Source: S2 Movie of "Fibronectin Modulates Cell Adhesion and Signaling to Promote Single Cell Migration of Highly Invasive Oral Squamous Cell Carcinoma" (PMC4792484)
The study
The authors ask how the composition of the extracellular matrix affects the migration of oral squamous cell carcinoma (OSCC) cells. They compare a low invasive line with high E-cadherin (Cal27) and a highly invasive line with low E-cadherin (SCC25) on different matrix proteins.

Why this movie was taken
It is part of the 2D migration assays and shows the low invasive, high E-cadherin line only. Cells were plated for 1 h on glass-bottomed dishes coated with laminin (2 µg/ml, upper row, blue label) or fibronectin (2 µg/ml, lower row, red label). Left column: time-lapse images without fluorescence, 10x objective (labelled DIC in the frames; the methods say phase contrast). Right column: tracks made by manually following the nucleus of migratory cells; the meaning of the different greys is not stated. The printed clock runs from 00:00 to 24:00 (h:min). Images were taken every 10 min, but the file has fewer frames than that implies, so the interval between frames shown is unsure. No scale bar.

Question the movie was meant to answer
How do these cells move over 24 h on each coating, and does their movement differ between the two?

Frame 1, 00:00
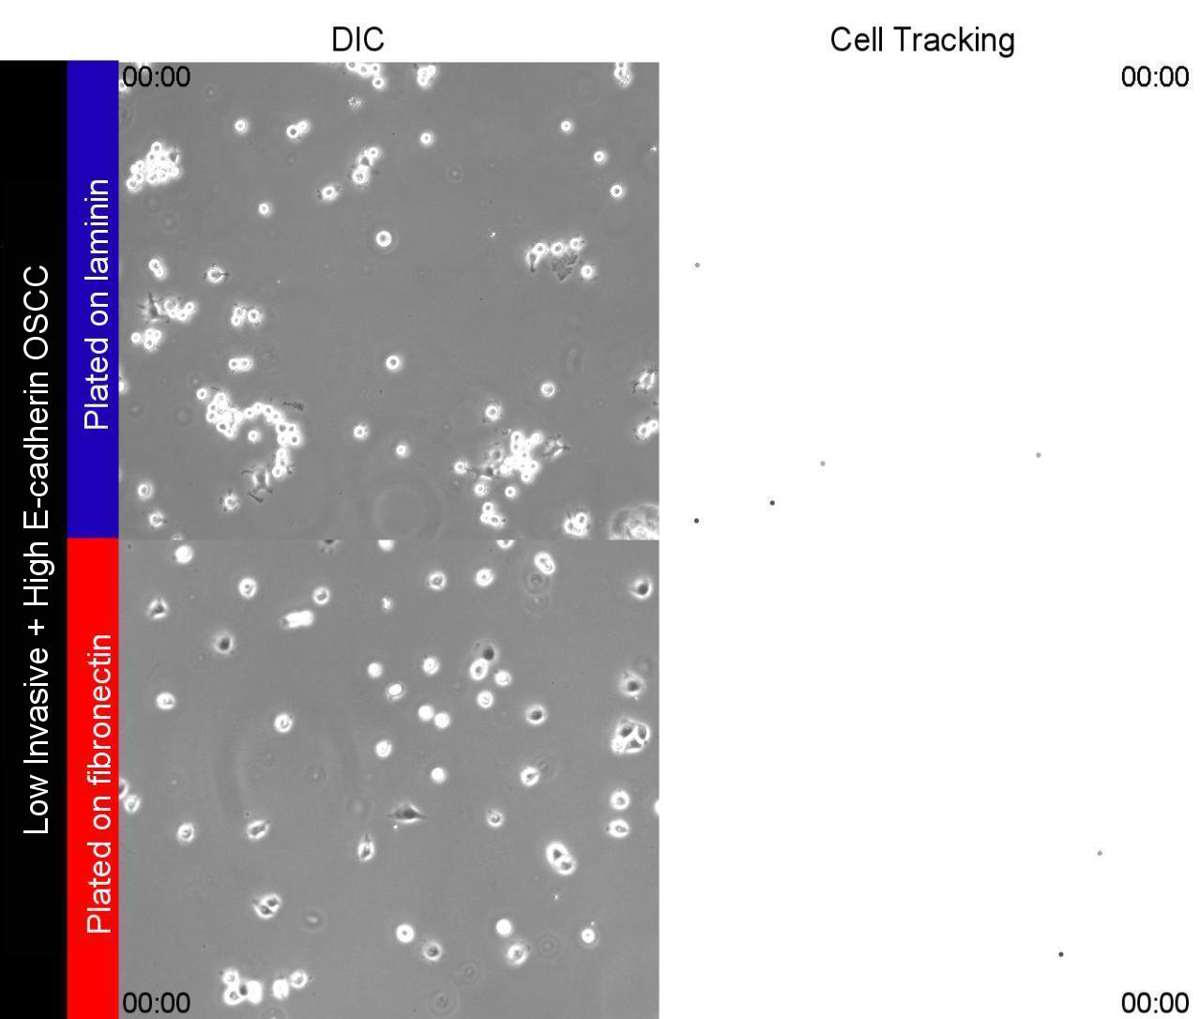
These are Cal27 oral carcinoma cells, an epithelial line that keeps high E-cadherin and so tends to hold its neighbours through actin-linked junctions. To move, each cell must also grip the coating through integrins: in other epithelia, mainly α3β1 and α6β4 on laminin, and α5β1 and αv integrins on fibronectin. Integrin binding drives actin-based protrusion and builds the adhesions a cell pulls against, so the matrix can set both how fast a cell spreads and whether it crawls or stays with its neighbours. The experiment asks how that balance plays out over 24 h on each protein.

About an hour after plating, the cells are still in early attachment. Most on both coatings are rounded and strongly refractile, so few have flattened. On laminin, many sit in chains and clumps, and a few at their edges are already thin, dark and jagged, having spread early. On fibronectin, cells are mostly single or in small groups, and several have darker centres or pointed edges, probably the start of spreading. The clumping may reflect incomplete dissociation or uneven seeding rather than laminin itself. The tracks are only starting points, five on laminin and two on fibronectin, so migration cannot be compared yet.

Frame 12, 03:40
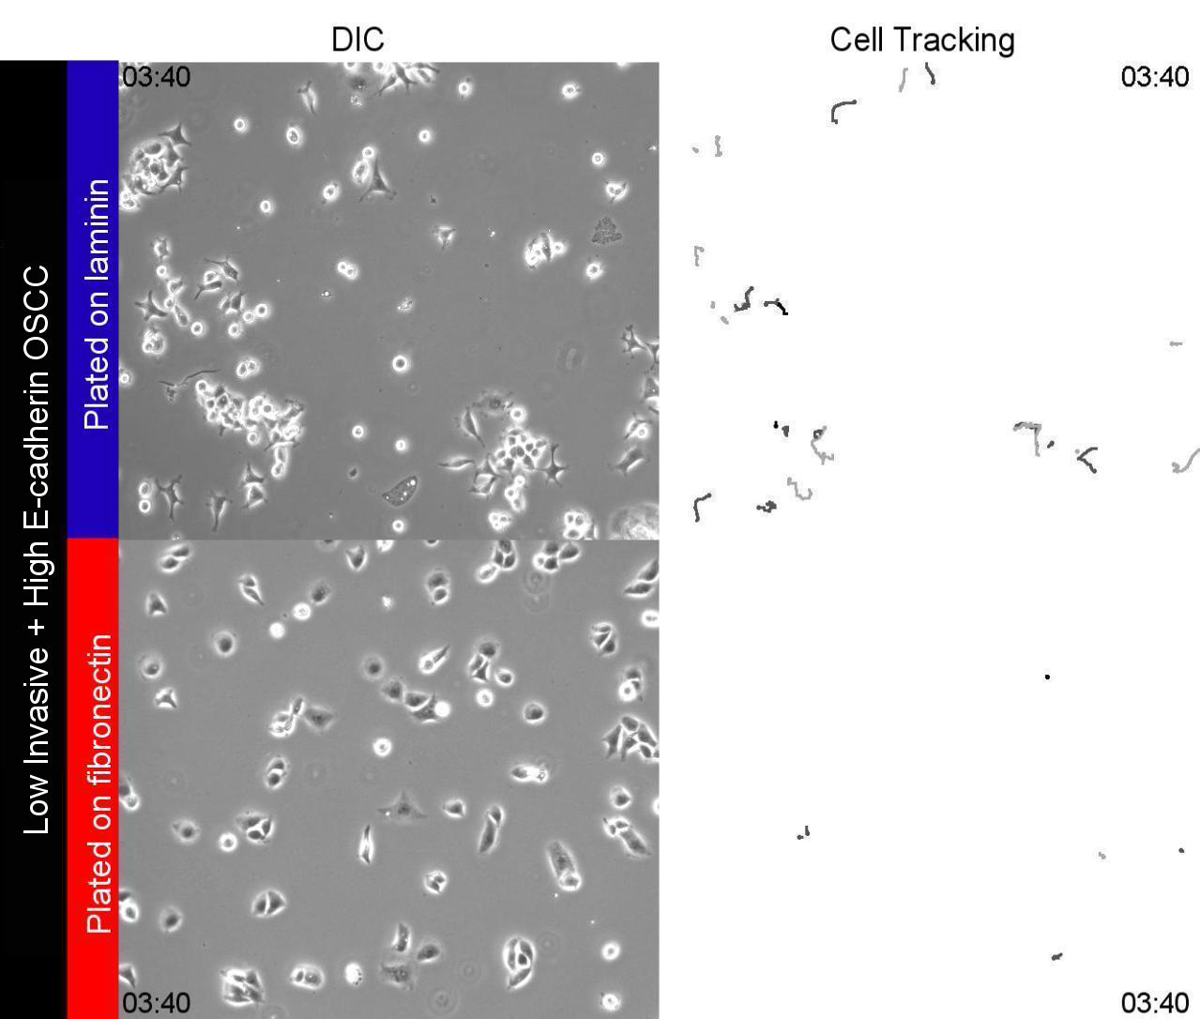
The two coatings are separating spreading from crawling, while cells on both begin to divide. On fibronectin, many Cal27 cells flatten within the first 40 to 80 minutes, turning darker and angular as they lose height, but then barely leave their places. Division already adds neighbours there: one cell of a flat pair rounds at about 02:00 and has split into a trio by 03:20. Only about six short tracks exist by 03:40. On laminin, many isolated cells stay round and refractile, while cells at clump margins become spindly or multi-pointed and crawl. About twenty tracks have begun, several longer and sharply turned, as expected if protrusions compete without a lasting front. Some round cells there are dividing rather than slow to spread: a many-armed cell rounds at 01:40, is two-lobed at 02:00 and leaves two armed daughters by 03:20. A broad, flat cell in open matrix has also just rounded up.

Fibronectin-bound integrins probably build firm, slowly released adhesions that favour spreading, whereas weaker or faster-turnover grip on laminin may let the rear detach. E-cadherin contacts could also restrain the fibronectin islands, but flattened single cells there hardly move either, so junctions alone do not explain it. Only cells judged migratory were tracked, and the denser clumps on laminin may also push cells outward.

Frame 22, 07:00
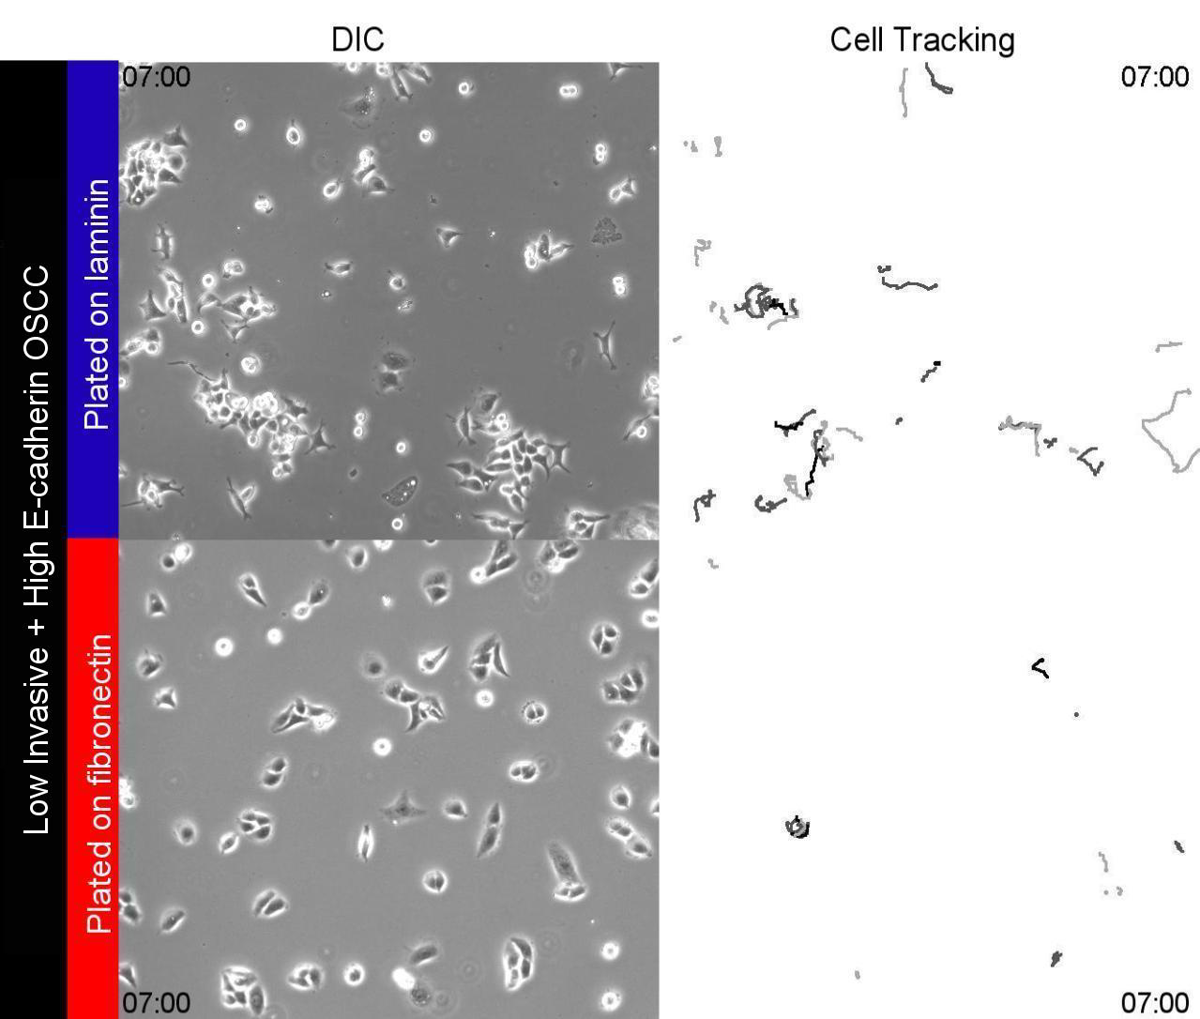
Cal27 cells on laminin now alternate between crawling, dividing and joining neighbours. A cell that had stayed round in open matrix is two-lobed at 03:40, and the two halves, probably sisters, come apart by about 05:20. One travels about three cell widths while the other stays nearby. Because they lie away from the clumps, crowding alone cannot explain laminin motility. The broad, flat cell that had just rounded also divides: it is two-lobed at 04:20, and its daughters flatten side by side by 05:40. Its rounding was mitotic, so a round cell is not always one that has yet to spread. Elsewhere, scattered cells gather into a compact group and their tracks loop locally, probably because new E-cadherin contacts redirect or hold them. Clumps flatten into tighter polygonal sheets with jagged, still-protruding edges.

On fibronectin, most cells keep their places but multiply. In one small island a cell rounds at 05:00 and splits at about 05:20, taking the trio to at least four; a lone flat cell rounds at 06:00 and is a pair by 07:00. Tracks in that island coil within its own width, so its cells shuffle or rotate around each other without the island travelling. Motor activity is therefore present but yields little displacement, perhaps because junctions and firm adhesions confine it. At least one laminin track has been removed, so visible tracks are not a cumulative count.

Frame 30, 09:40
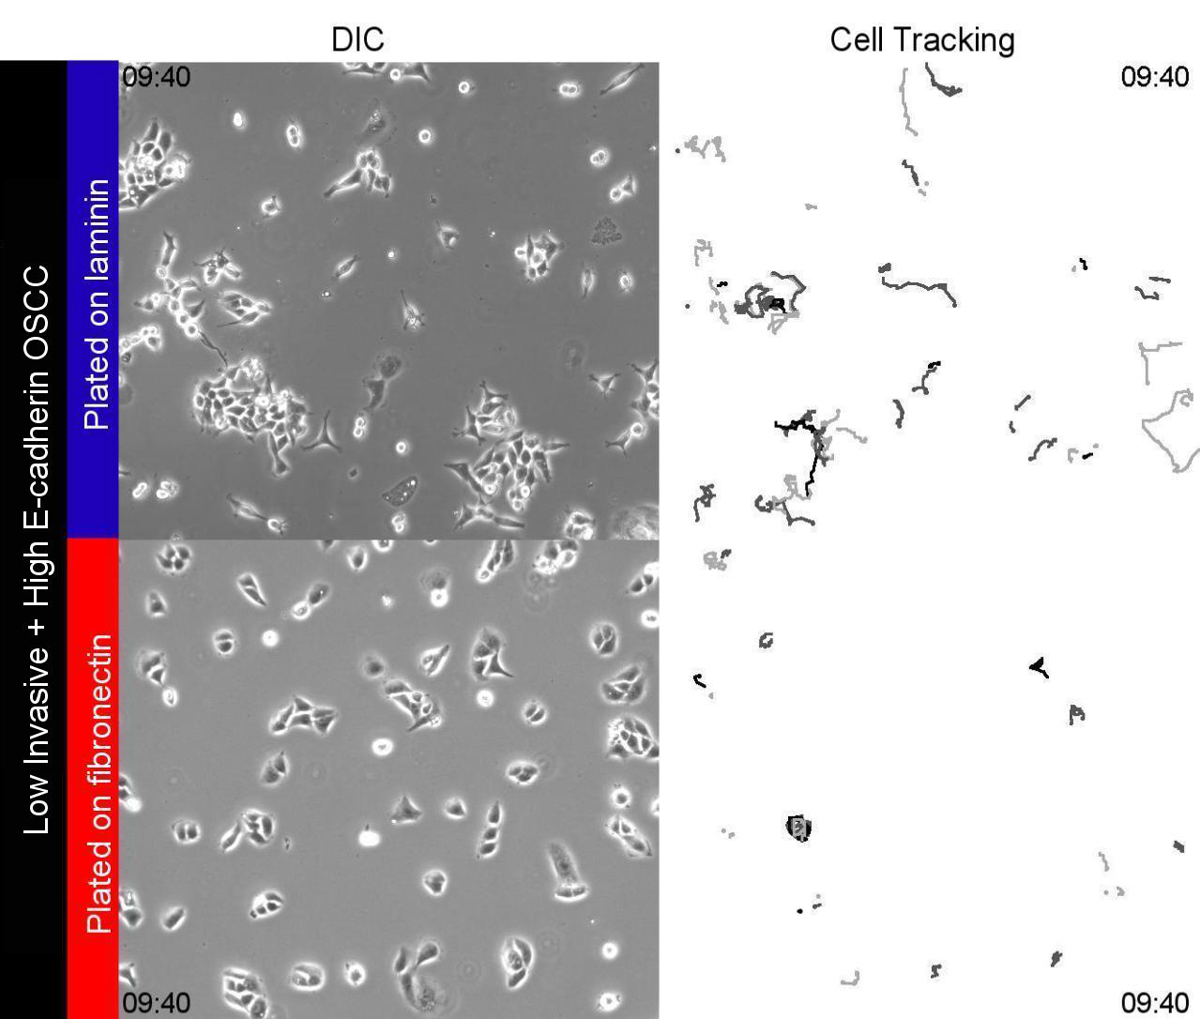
On laminin, Cal27 cells are increasingly sorting into cohesive groups while single cells keep remodelling. The two large clumps and a small group beside them become rounder and more tightly packed, probably as E-cadherin junctions strengthen and actomyosin shortens their free edges. Edge cells remain pointed, so cohesion has not switched off protrusion. One three-armed cell stands clear of a clump yet barely advances: probably its arms grip and pull against each other. The travelling sister of the separated pair elongates from a rounded shape at about 07:20 and crawls one or two cell widths. By 09:00 both sisters point long, thin arms at each other, nearly touching, then withdraw them, so a protrusion toward a neighbour does not commit a cell to contact.

On fibronectin, islands grow in place by division. One lone flat cell rounds at 07:00 and splits by 07:40; another rounds at 08:00 and is a flat pair by 09:20. Daughters stay joined. In the pair formed just before 07:00, the shared boundary swings in the same direction at nearly every 20-minute step, so the sisters turn around each other. A neighbour also comes to touch the small rotating island. More fibronectin cells are now tracked, but their paths stay short, supporting poor displacement rather than a lack of motility.

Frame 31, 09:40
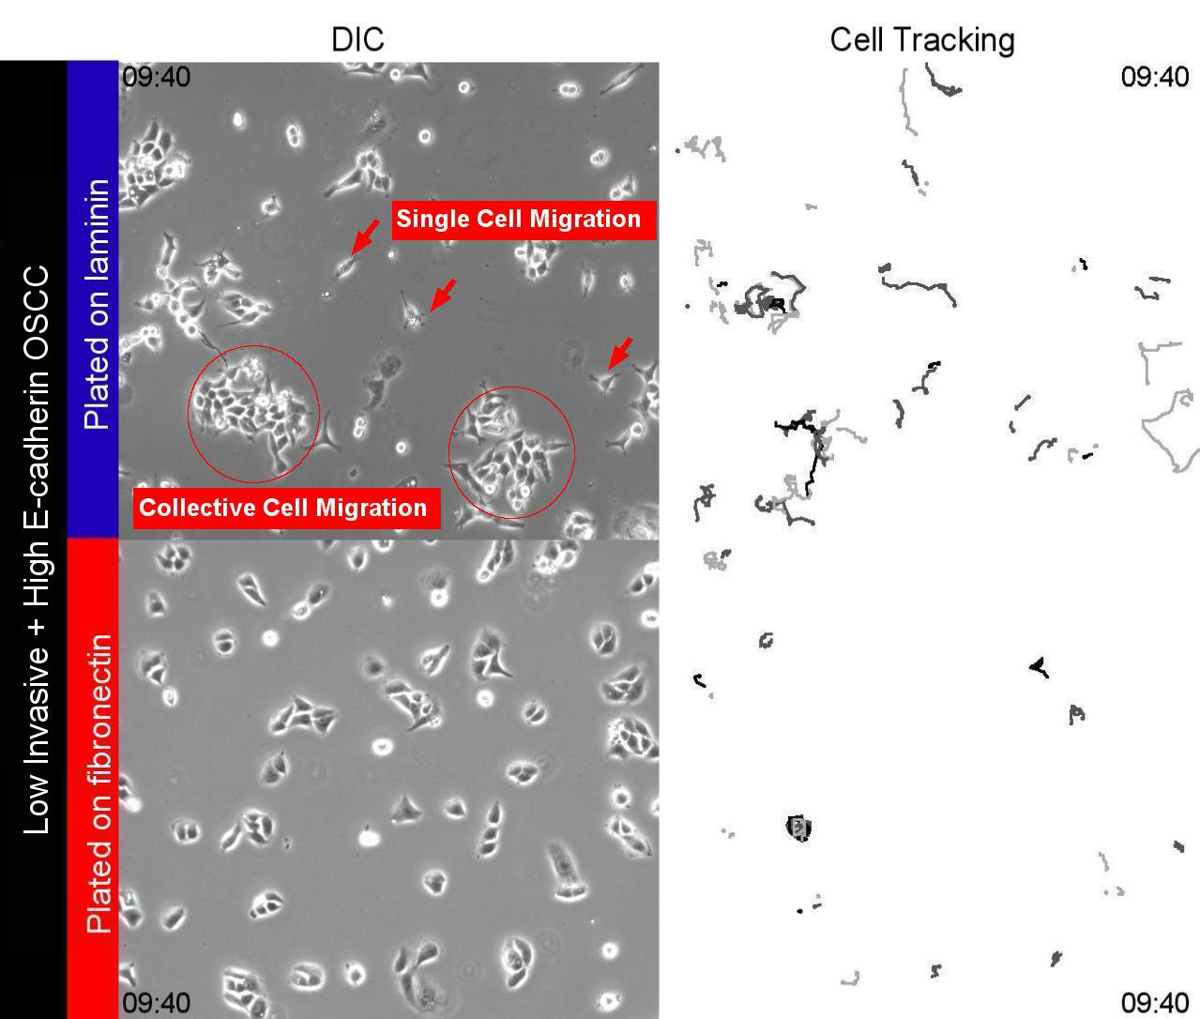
The cells have not changed: the clock is paused at 09:40 while the authors mark two modes of movement on laminin, so this adds interpretation rather than new behaviour. The marked single cells are spindly or multi-pointed and free of neighbours. Two of them are the sisters that separated earlier, and the long track spanning the gap belongs to just one of them; the other has only a short, knotted track beside its starting place. A hooked track ends at the third cell. Two of the three have therefore really travelled, probably by repeatedly choosing a new leading protrusion, while the stay-behind sister shows that cells of the same origin on the same coating can differ.

The circled clumps move while keeping contacts, in the authors' reading, probably through E-cadherin, which would let pulling edge cells tug on followers. The evidence for collective migration is weaker here: one track follows a short strand extending from the left clump, but nearby tracks diverge, and those at the other clump are short. That also fits edge spreading or local rearrangement; shared direction among neighbours would be needed to show coordinated advance.

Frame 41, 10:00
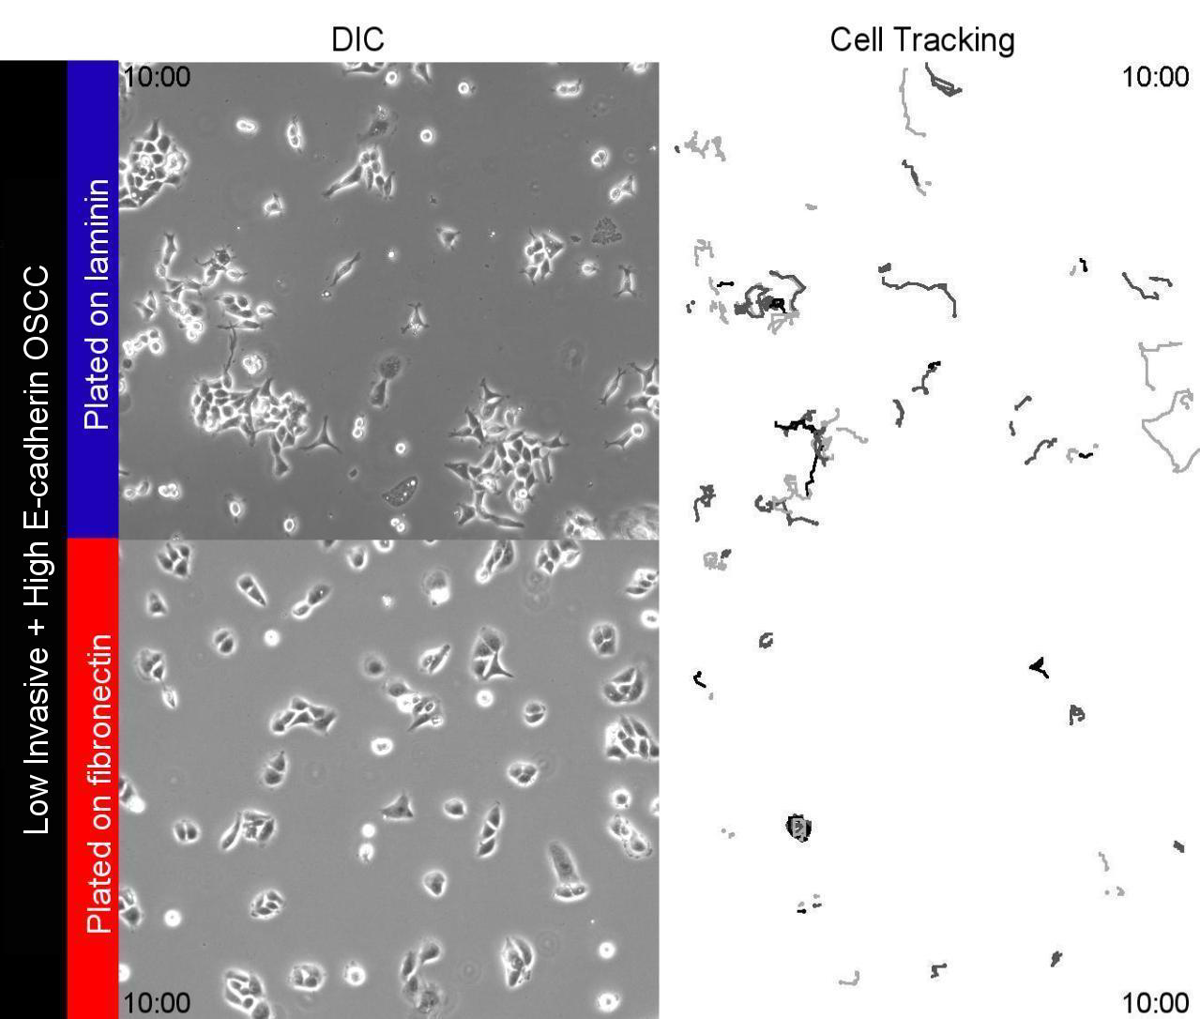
Over these 20 minutes Cal27 cells on laminin mostly reshape rather than travel. The marked cell with several arms becomes a two-ended spindle, probably by withdrawing an arm and setting up one main axis. The other two marked cells lengthen or trade projections but stay nearly in place. In a neighbouring pair, a rounded cell spreads into an armed shape while its spindle-shaped neighbour shortens, so crawling here probably proceeds in bouts. A bright, round cell between the upper groups becomes two-lobed, probably dividing although it has not spread, so laminin does not require full spreading before mitosis.

The circled clump beside the three-armed cell draws its upper margin away from a bright, rounded group that stays behind, while a thin dark strand, with no clear cell body, still reaches from the clump toward cells above. Actomyosin tension carried across E-cadherin junctions could do this where contacts are weak. The other clump keeps pointed edge cells facing several directions, so packing has not smoothed its margin. Neither clump clearly advances as a unit.

On fibronectin, cells and tracks barely shift; in the central island one cell brightens, perhaps rounding before division.

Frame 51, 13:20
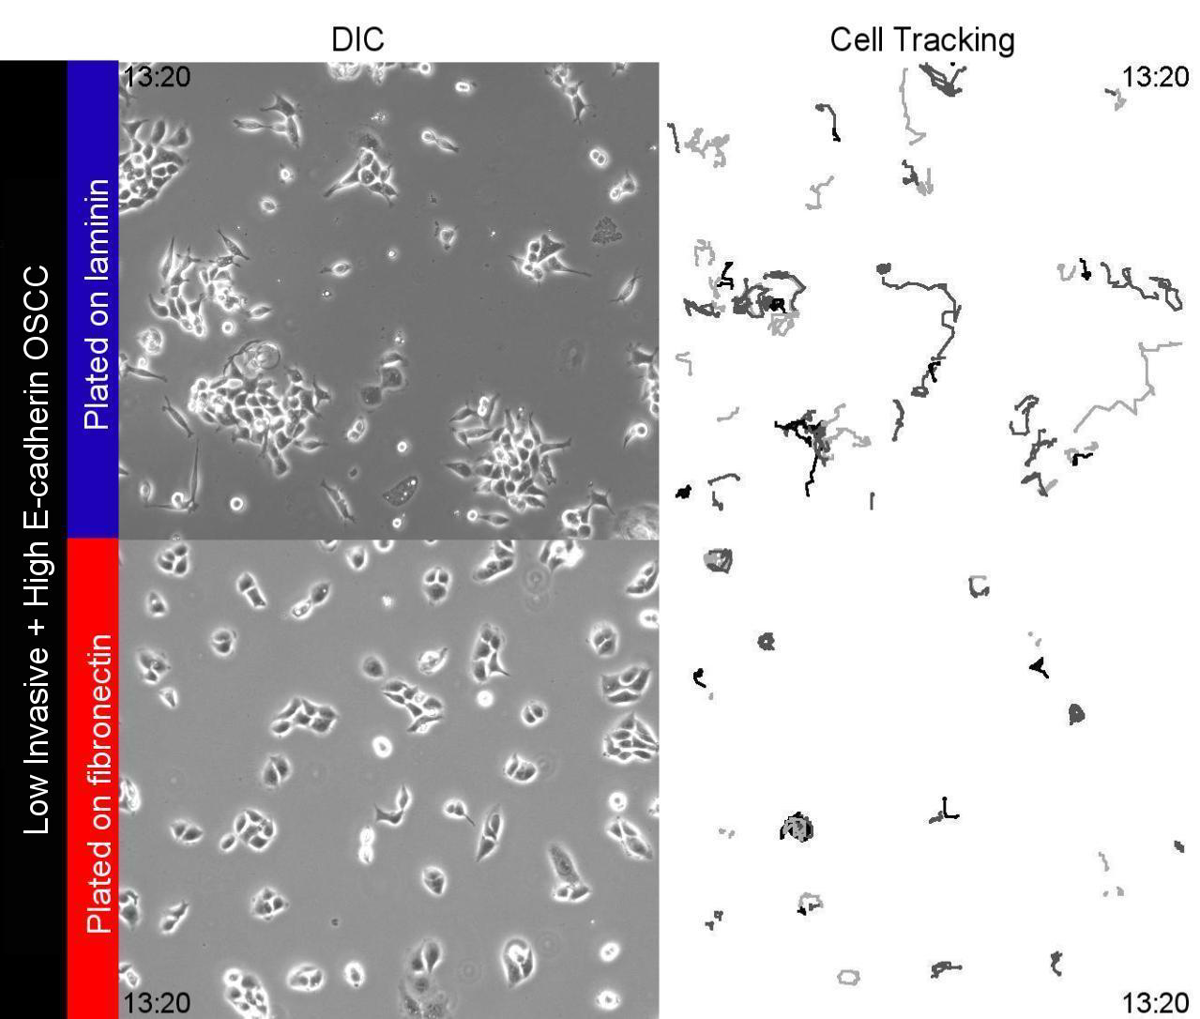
Single Cal27 cells on laminin are converting motility into cell contact. The small armed cell in mid-field rounds briefly near 10:40, then crawls to the flat pair and is touching it by about 12:20, forming a trio. Briefly dropping its old adhesions probably let it set up a new front. Late rounded cells near the left clump spread into long spindles, and the doublet that formed at 10:00 spreads into two spindles, so cells can divide while round and start protruding afterwards. The left clump broadens and again meets the rounded group above it, so the separation at 10:00 was temporary. The right clump keeps pointed edges facing several ways and shows no net advance, which argues for local edge spreading over collective travel.

On fibronectin, islands turn and divide in place. In one pair the boundary between the daughters swings the same way at every 20-minute step from 10:00 to 13:00, about one full turn in three hours, while another pair hardly turns; several tracks thicken or close into rings. Balanced protrusions held together by E-cadherin could produce this; T84 epithelial colonies also rotate without imposed boundaries (PMC9943890). In the central island two cells round at 10:40, and by 11:20 smaller daughters lie in their place. Elsewhere, an angular cell rounds at 10:40 and splits into two joined daughters by 12:00.

